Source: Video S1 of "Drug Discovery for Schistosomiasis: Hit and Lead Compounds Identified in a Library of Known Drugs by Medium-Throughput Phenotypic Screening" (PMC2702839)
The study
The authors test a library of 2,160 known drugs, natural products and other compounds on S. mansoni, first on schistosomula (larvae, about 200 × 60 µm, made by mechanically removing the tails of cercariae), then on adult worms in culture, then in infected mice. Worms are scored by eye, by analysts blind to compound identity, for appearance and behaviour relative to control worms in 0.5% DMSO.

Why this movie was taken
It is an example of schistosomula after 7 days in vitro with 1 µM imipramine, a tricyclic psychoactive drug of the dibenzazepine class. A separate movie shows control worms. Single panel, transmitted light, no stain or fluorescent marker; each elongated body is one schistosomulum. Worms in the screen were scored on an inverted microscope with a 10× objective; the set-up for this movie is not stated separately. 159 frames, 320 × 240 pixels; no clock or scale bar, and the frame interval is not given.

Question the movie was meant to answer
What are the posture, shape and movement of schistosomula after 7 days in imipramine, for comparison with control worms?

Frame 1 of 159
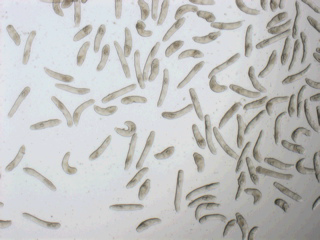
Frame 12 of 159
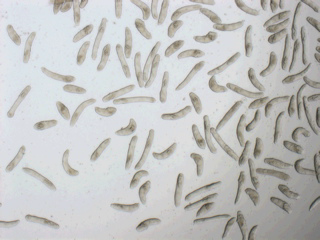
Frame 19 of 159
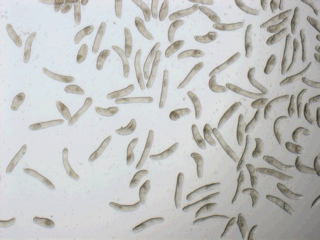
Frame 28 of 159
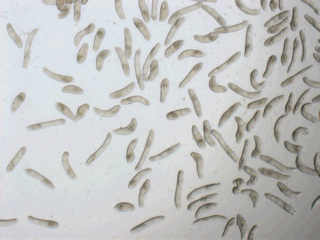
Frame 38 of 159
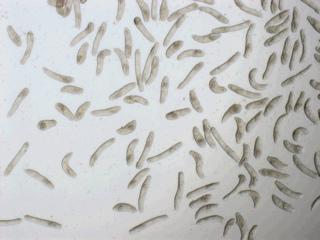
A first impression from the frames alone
Individual worms repeat the long/short cycle at a similar interval of roughly 30-40 frames. Seen: following single isolated worms across the sampled frames, the upper edge worm is a short oval at about 19-32, 59-70, 95-104 and 127-131 and a rod in between, so it starts shortening about every 32-40 frames. Its inner neighbour is short at 5-12, 37-41, 86-95, 118-127 and 157-159, with one interval longer than the rest. The lower-corner worm is first seen short at about 14, 50 and 91. The notes stress irregular, out-of-step motion and miss this repeat. Inference: each worm may contain a slow neuromuscular oscillator that alternates long and short states, with imipramine perhaps releasing or strengthening it. Other worms, such as an isolated lower rod (short at about 46, 73 and 113), look less regular, so this may hold for only part of the population. Sampling gaps of 1-5 frames limit the precision.

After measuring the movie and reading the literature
A few drugged fluke larvae contract fairly regularly
In the imipramine movie young blood flukes shorten and stretch far more often than in the control movie, but only 3 of 21 fully visible worms do so at a detectably even interval, and the movie is too short to show whether each worm runs on its own clock.

Schistosomula move by shortening and stretching. The first reader proposed that in imipramine individual worms repeat this every 30-40 frames, perhaps from a slow oscillator. The test that would decide this, ten or more cycles per worm, cannot be run: the movie holds at most five contractions per worm.

What can be tested mostly limits the claim. I measured body length in 22 drug and 28 control worms. On unclipped frames, 3 of 21 drug worms have significant autocorrelation, about 1 is expected by chance, and that excess is not itself significant (p=0.085). Only 1 of the 3 named worms is among them. The test can find rhythm: synthetic traces with 10% jitter give a median peak of 0.71, though loose rhythms would often be missed.

The upper edge worm is the striking case. It swings between about 19 and 43 pixels, with intervals of 40, 33, 33 and 33. It is clipped by the image edge after frame 107; before that, its autocorrelation is 0.53 at lag 37 (p=0.003), short of significance after correction for 21 worms. The late contractions are visible by eye. The inner neighbour (51, 32, 39) and lower-corner worm (35, 38) are not significant.

Across all worms the median interval is 41.5 frames, range 29-97, with 40% in 30-40. Intervals vary as much within worms as between them at every threshold tried. Neighbours are not synchronised.

I favour ordinary contractions made more frequent, each followed by a variable pause. This is not a clean win. The 29-frame minimum holds only for large contractions; counting smaller ones, intervals fall to 10 frames. A minimum-gap model reproduces the regularity in 13-28% of runs if the gap is 28 frames and worms differ in rate, but in 1-4% if the gap is 20, and in 1% or less with one shared rate. The oscillator is neither supported nor excluded.

Contraction rate differs more clearly than rhythm: 1.49 against 0.19 per 100 frames, if frame rates match, from one movie each. No control worm made two large contractions, so control regularity is untestable; one made repeated small stretches.

The source paper calls the movie 'overactive' and leaves the mechanism open; Figures 1-4 and Table 1 show no movement traces. PMC7752906 already measured imipramine's effect on contraction frequency at 2 h, and PMC3471343 plotted single-worm traces on day 7. What is left is the interval statistics: a modest lead.

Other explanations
1. A slow oscillator in each worm (first reader). For: 3 of 21 worms with p<0.05 at lags 37-42; the edge worm's near-even intervals; the poor fit of single-rate and short-gap models. Against: 18 of 21 not detectable, 2 of 3 named worms fail, the enrichment itself is not significant (p=0.085), within-worm spread is not smaller than between-worm spread, at most 5 events per worm. About 0.25. The deciding test, recordings of 10 or more cycles per worm, cannot be run on 159 frames; a noisy oscillator and a minimum-gap process cannot be separated here.

2. Purely random (Poisson) timing of large contractions. Against: with no minimum gap the simulated within-worm CV is 0.76, and 0.15 was not reached in 1,000 runs. Partly built in, because a completed 8-px swing takes time. About 0.03.

3. Imaging artefact. Against: worms are out of phase (mean correlation -0.01), frame differences are steady, shape changes are plain by eye, and the edge worm keeps p=0.003 without its clipped frames. About 0.02.

4. Chance choice of regular-looking worms. The reader already noted less regular ones, and 3 of 21 against 1 expected is not significant; this may account for much of the reported similarity and can hold alongside the main explanation.

5. Contact between neighbours triggering contraction. Not tested; the isolated edge worm being regular argues against it as the sole cause. About 0.05.

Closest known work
Nearest: PMC7752906 (opened by keyword). S. mansoni somules filmed for 20 s at 1.66 Hz; after 2 h, 1 µM imipramine gave frequency of length change 0.36 Hz against 0.21 Hz in DMSO, and rate 6 against 2 µm/s. Same: drug, dose, length-contraction frequency. Differs: 2 h rather than 7 d, population averages of direction changes, no interval-regularity test in the passages read.

PMC3471343 (opened by keyword): body-size time series of single schistosomula on day 7 in imipramine (Figures 4, 12, 13), clustered by activity; mentions a 'movement cycle' and that shape traces carry movement frequency. Same: per-worm traces, drug, day. Differs: no periodicity test in the passages read; its figures could not be viewed and may show similar cycles.

PMC3894222 (opened by keyword): movement 'dominated by repeated shortening and elongation of the body', counted per minute; serotonin raises it, Sm5HTR knockdown lowers it. Differs: not imipramine, counts only.

PMC2919380 (search result only): neuropeptide-induced muscle contraction; not opened.

Left as new: only the per-worm interval statistics, with even intervals in 3 of 21 worms.

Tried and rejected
- Centroid-only tracking lost the inner neighbour and the edge worm; replaced by label propagation with splitting of touching worms.
- Excluded: truncated worms 46, 1, 61 (drug) and merged pairs 41, 42 (control).
- First autocorrelation test included the edge worm's clipped frames and an interpolated start for the inner neighbour. Repeated on clean frames: same 3 worms, edge worm weaker.
- Worm-specific period: no support at five thresholds.
- First minimum-gap simulation with rates differing between worms gave too many events (61-71 against 52). Rerun with matched counts: still possible at a 28-frame gap (0.13-0.28), weak at 20 (0.014-0.040).
- Absolute 29-frame minimum interval: rejected as threshold-dependent.
- Median interval is stable at 39-41.5 frames for 5-12 px, but mean within-worm CV ranges from 0.15 to 0.30.
- Seconds were not computed: frame rate unknown.
- Searches on rhythmic or spontaneous contraction found no closer paper.

